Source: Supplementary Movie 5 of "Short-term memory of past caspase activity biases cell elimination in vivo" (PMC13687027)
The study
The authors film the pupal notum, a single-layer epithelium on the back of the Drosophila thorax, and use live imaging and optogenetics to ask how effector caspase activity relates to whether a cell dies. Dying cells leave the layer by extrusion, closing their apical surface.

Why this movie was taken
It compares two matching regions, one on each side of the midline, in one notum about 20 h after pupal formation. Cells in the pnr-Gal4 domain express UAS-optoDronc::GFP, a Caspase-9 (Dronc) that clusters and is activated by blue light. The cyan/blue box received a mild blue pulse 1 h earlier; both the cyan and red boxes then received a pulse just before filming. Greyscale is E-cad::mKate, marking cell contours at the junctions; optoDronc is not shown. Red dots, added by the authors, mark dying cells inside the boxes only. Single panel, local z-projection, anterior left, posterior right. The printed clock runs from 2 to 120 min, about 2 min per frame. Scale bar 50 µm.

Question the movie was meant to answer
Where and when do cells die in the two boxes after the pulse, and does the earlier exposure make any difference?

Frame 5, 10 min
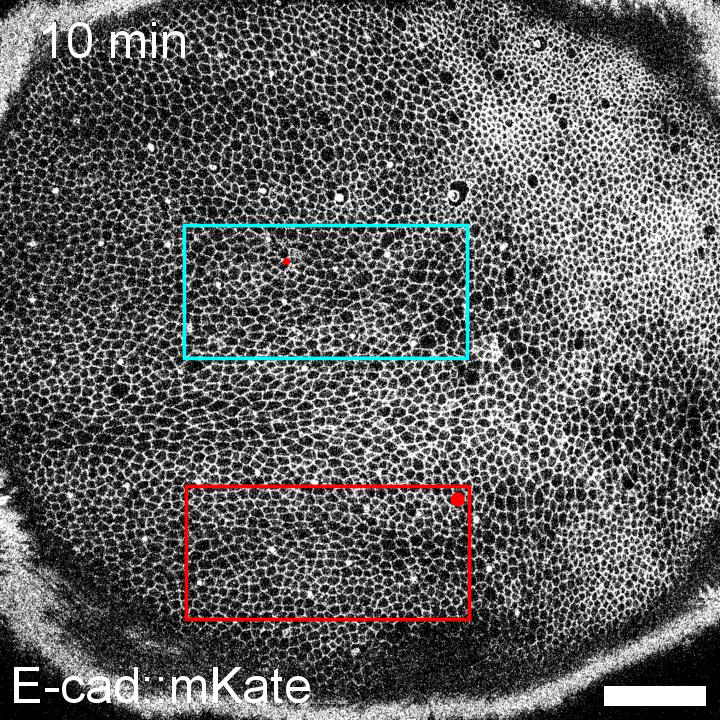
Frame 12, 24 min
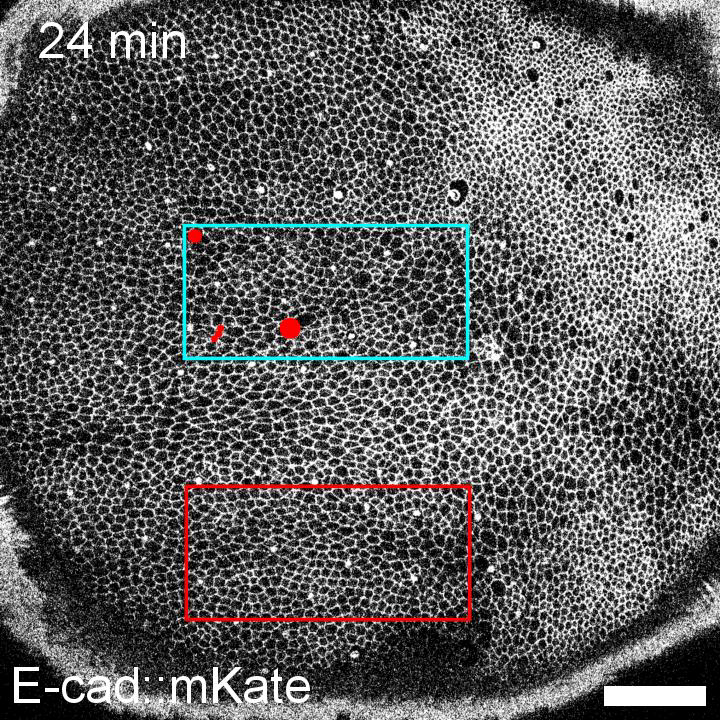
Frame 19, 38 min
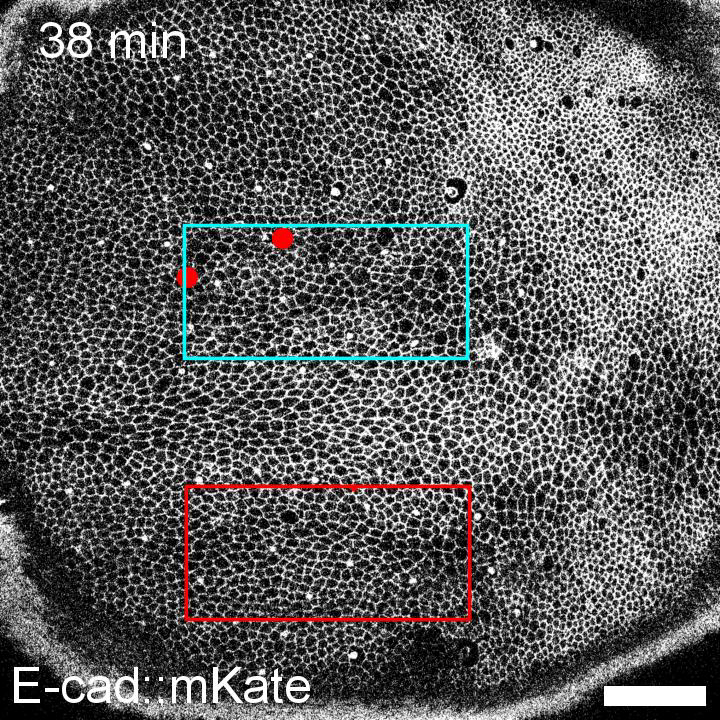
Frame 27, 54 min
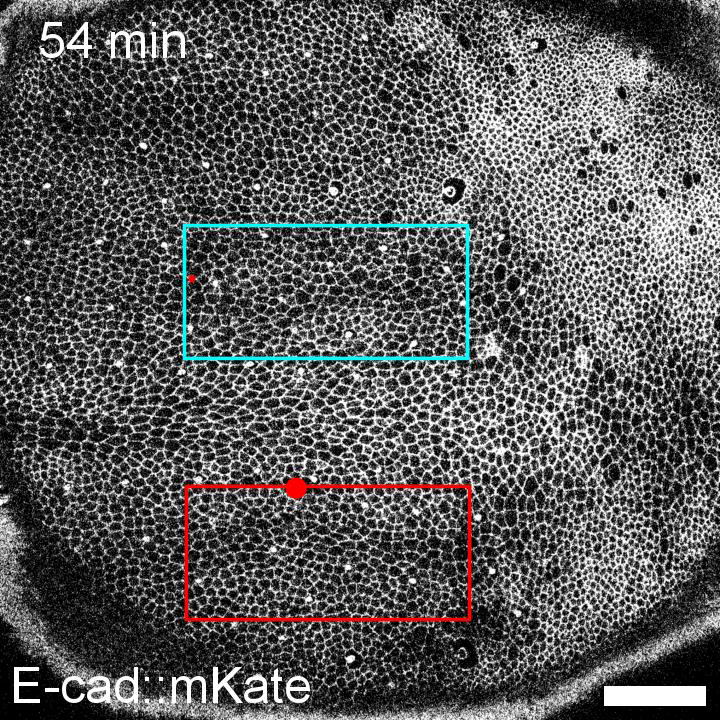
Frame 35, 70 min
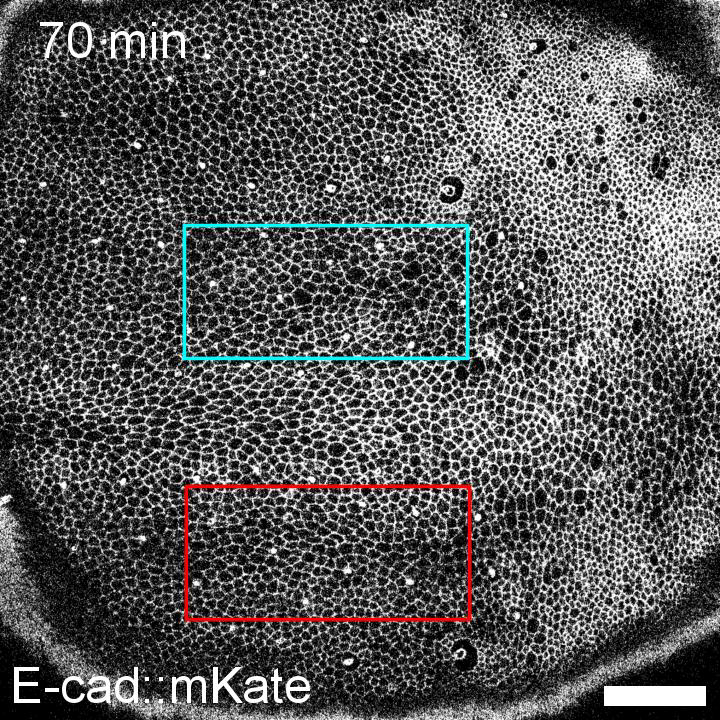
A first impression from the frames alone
Cells in the pre-exposed region die repeatedly at almost the same spot, about 16-22 min apart. Seen: a cell marked from 10 min is followed from 26 min by another at nearly the same position. The anterior-edge death from 34 min is followed by one from 54 min within about a cell. A lateral death from 12 min is followed by one close by from 34 min. The tight trio from 24 min is followed from 74 min by a death about one cell away. Established: in this tissue a dying cell triggers an ERK pulse that protects its neighbours for a while, so the surroundings of a death should be the safest place. Inference: in primed cells a death may promote the next one. A neighbour stretched or pulled into the closing site could be pushed over threshold, or the protective ERK pulse could arrive after priming has passed a point of no return. The roughly one-extrusion interval suggests the second cell starts to close as the first finishes. Local patches of high optoDronc would give the same pattern.

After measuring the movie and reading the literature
Close-by repeat deaths: weak excess, no trigger shown
In the twice-lit patch of one fly, 4 pairs of death sites lie within a cell or so of each other and 10-22 minutes apart where about 2 are expected by chance, but in 3 of 4 pairs the second site was already shrinking or collapsed before the first death was marked, so nothing shows that one death sets off the next.

What would be needed to show that one death promotes the next is missing: certain neighbour tracking, optoDronc and ERK per cell, and a second twice-lit animal. What can be counted is a weak excess of close, staggered deaths in one patch of fly back epithelium.

Every isolated red dot is the same stamp over five frames, so it gives a place and a peak time, not a duration. The cyan box holds about 19 marks, the red about 4. Four near pairs are staggered by 10-22 min: 14/30 min (3.4 µm), 38/58 (3.7 µm), 16/38 (6.1 µm) and 16/26 (6.0 µm, missed by the reader). The trio's follower comes 50 min later, outside the claim. Drift is small.

Against chance, the answer depends on how synchronous neighbours are treated. With all marks, near pairs equal the shuffles (4 vs 4.2 within 8 µm), and the strongest signal is same-time neighbours (4 vs 1.2, p=0.017). With synchronous groups merged and kept apart in the shuffle, 4 pairs within 7 µm face 1.7-2.0 expected, and 4 within 10 µm face 2.1-2.5 (p=0.09-0.17). Corrected over radii, p is 0.03-0.08, with a lag range taken from the claim.

Elsewhere the pattern is mixed. Movie 6 late shows a weak excess that depends on the merging window (corrected p 0.01-0.09). Movie 3 stimulated, its unstimulated panel and Movie 6 hid RNAi show none that is clear. It is tempting to read this as needing past caspase activity, but that is one animal per condition, noticed after testing.

The pixels speak against a causal order. In 3 of 4 pairs the second site was already shrinking or collapsed before the first mark peaked: nearly closed junctions at 2-6 min (14/30), a neighbour falling from 54 to 28 px² at 24-34 min (38/58), a tiny cell gone by 6-8 min (16/26). The fourth is unresolved. Dots and the box line hide key frames, and some repeats may be one site marked twice.

The simplest account is inferred: neighbours with similar susceptibility answer one pulse at different speeds. Singly lit boxes also show clumped deaths (Supplementary Fig. 3A). The source reports priming, spatial clustering and ERK protection, but no space-time pairing in what I read; the image of Fig. 2D-E was unavailable. Neighbour deaths together, or spread over about 30 min, are known in the abdomen (PMC11472926). Interest is low.

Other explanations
1. A death promotes the next (pulling, stretching, late ERK pulse): about 12%. For: the staggered excess here and in Movie 6 late, a tissue with more past caspase activity, and no clear excess in hid RNAi where that past is erased. Against: order inside 3 of 4 pairs; no excess in Movie 3 stimulated (10 vs 10.6-12.5 for 2-4 min merging). The priming contrast rests on one animal per condition and was seen only after testing.

2. One closing site, or two collapsed neighbours, marked twice or late: about 15%. For: 2 of 4 pairs are 3.4-3.7 µm apart, under a cell width; bright scars persist between marks; the 16/26 site lost its small cell about 20 min before its mark. Against: in 38/58 a distinct neighbour is visible at 24-34 min.

3. Local patches of high optoDronc: part of shared susceptibility, unmeasured here. The paper says driver variability does not explain the tissue-scale pattern.

4. Priming breaks ERK protection: untestable here. Deficits at 10-60 min in Movies 3 and 6 with all marks (<8 µm: 16 vs 24; 16 vs 36; hid RNAi 24 vs 36) disappear after merging, so these marks show neither protection nor its failure. An excess at 5-9 min within 10 µm in those panels (10 vs 3.6, 9 vs 4.3, 13 vs 5.9) may be the tail of synchronous groups.

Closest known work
Nearest opened: PMC11472926 (Yuswan 2024, passages). Pupal abdominal larval cells with low EGFR/ERK die in near-simultaneous neighbour clusters, with a few cases spread over about 30 min, tested against simulated random death. Same: adjacent cells dying together or shortly after. Differs: other tissue, no optoDronc or caspase priming. Left as new: only a weak excess of 10-24 min near pairs in one twice-lit notum.
PMC13687027 (source, passages): same deaths, priming, spatial clustering, ERK protection; no temporal pairing.
PMC10323232 (DeXtrusion, keyword passages): extrusion detector; cites ERK protection and positive feedback on apoptosis.
PMC8221813 (Valon 2021): tried, not in the open collection; known only as the source cites it.
PMC3779319 (Perez-Garijo 2013, abstract only): dying cells induce apoptosis at a distance through Eiger/JNK.
PMC10108703 (abstract only): in EGFR-mutant embryos sporadic extrusion starts a cascade.

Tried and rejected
- My first verdict, "not real": withdrawn. A shuffle with merged groups kept apart and radii corrected leaves a weak excess (p 0.03-0.08).
- Uncorrected merged test: biased towards later lags because shuffles could fill the emptied short lags; replaced by a check. Its Movie 6 hid result at 8 min merging (p=0.018) weakened to 0.07-0.17.
- Dot growth as extrusion progress: rejected, fixed stamp.
- Drift as the cause of overlap: rejected at 10-22 min lags.
- First Movie 6 dot fit failed (62% of red unexplained); redone (11%). Touching dots in Movies 3 and 6 may still be miscounted; drift there was not corrected.
- Deficit at 10-60 min as ERK protection: withdrawn.
- Red box as internal control: about 4 deaths, no power.
- Junction brightness around marks: rises before and falls after, compatible with marks near closure, but the dots hide the closing frames.
- Automatic area tracking: labels swap, so only large changes are used.

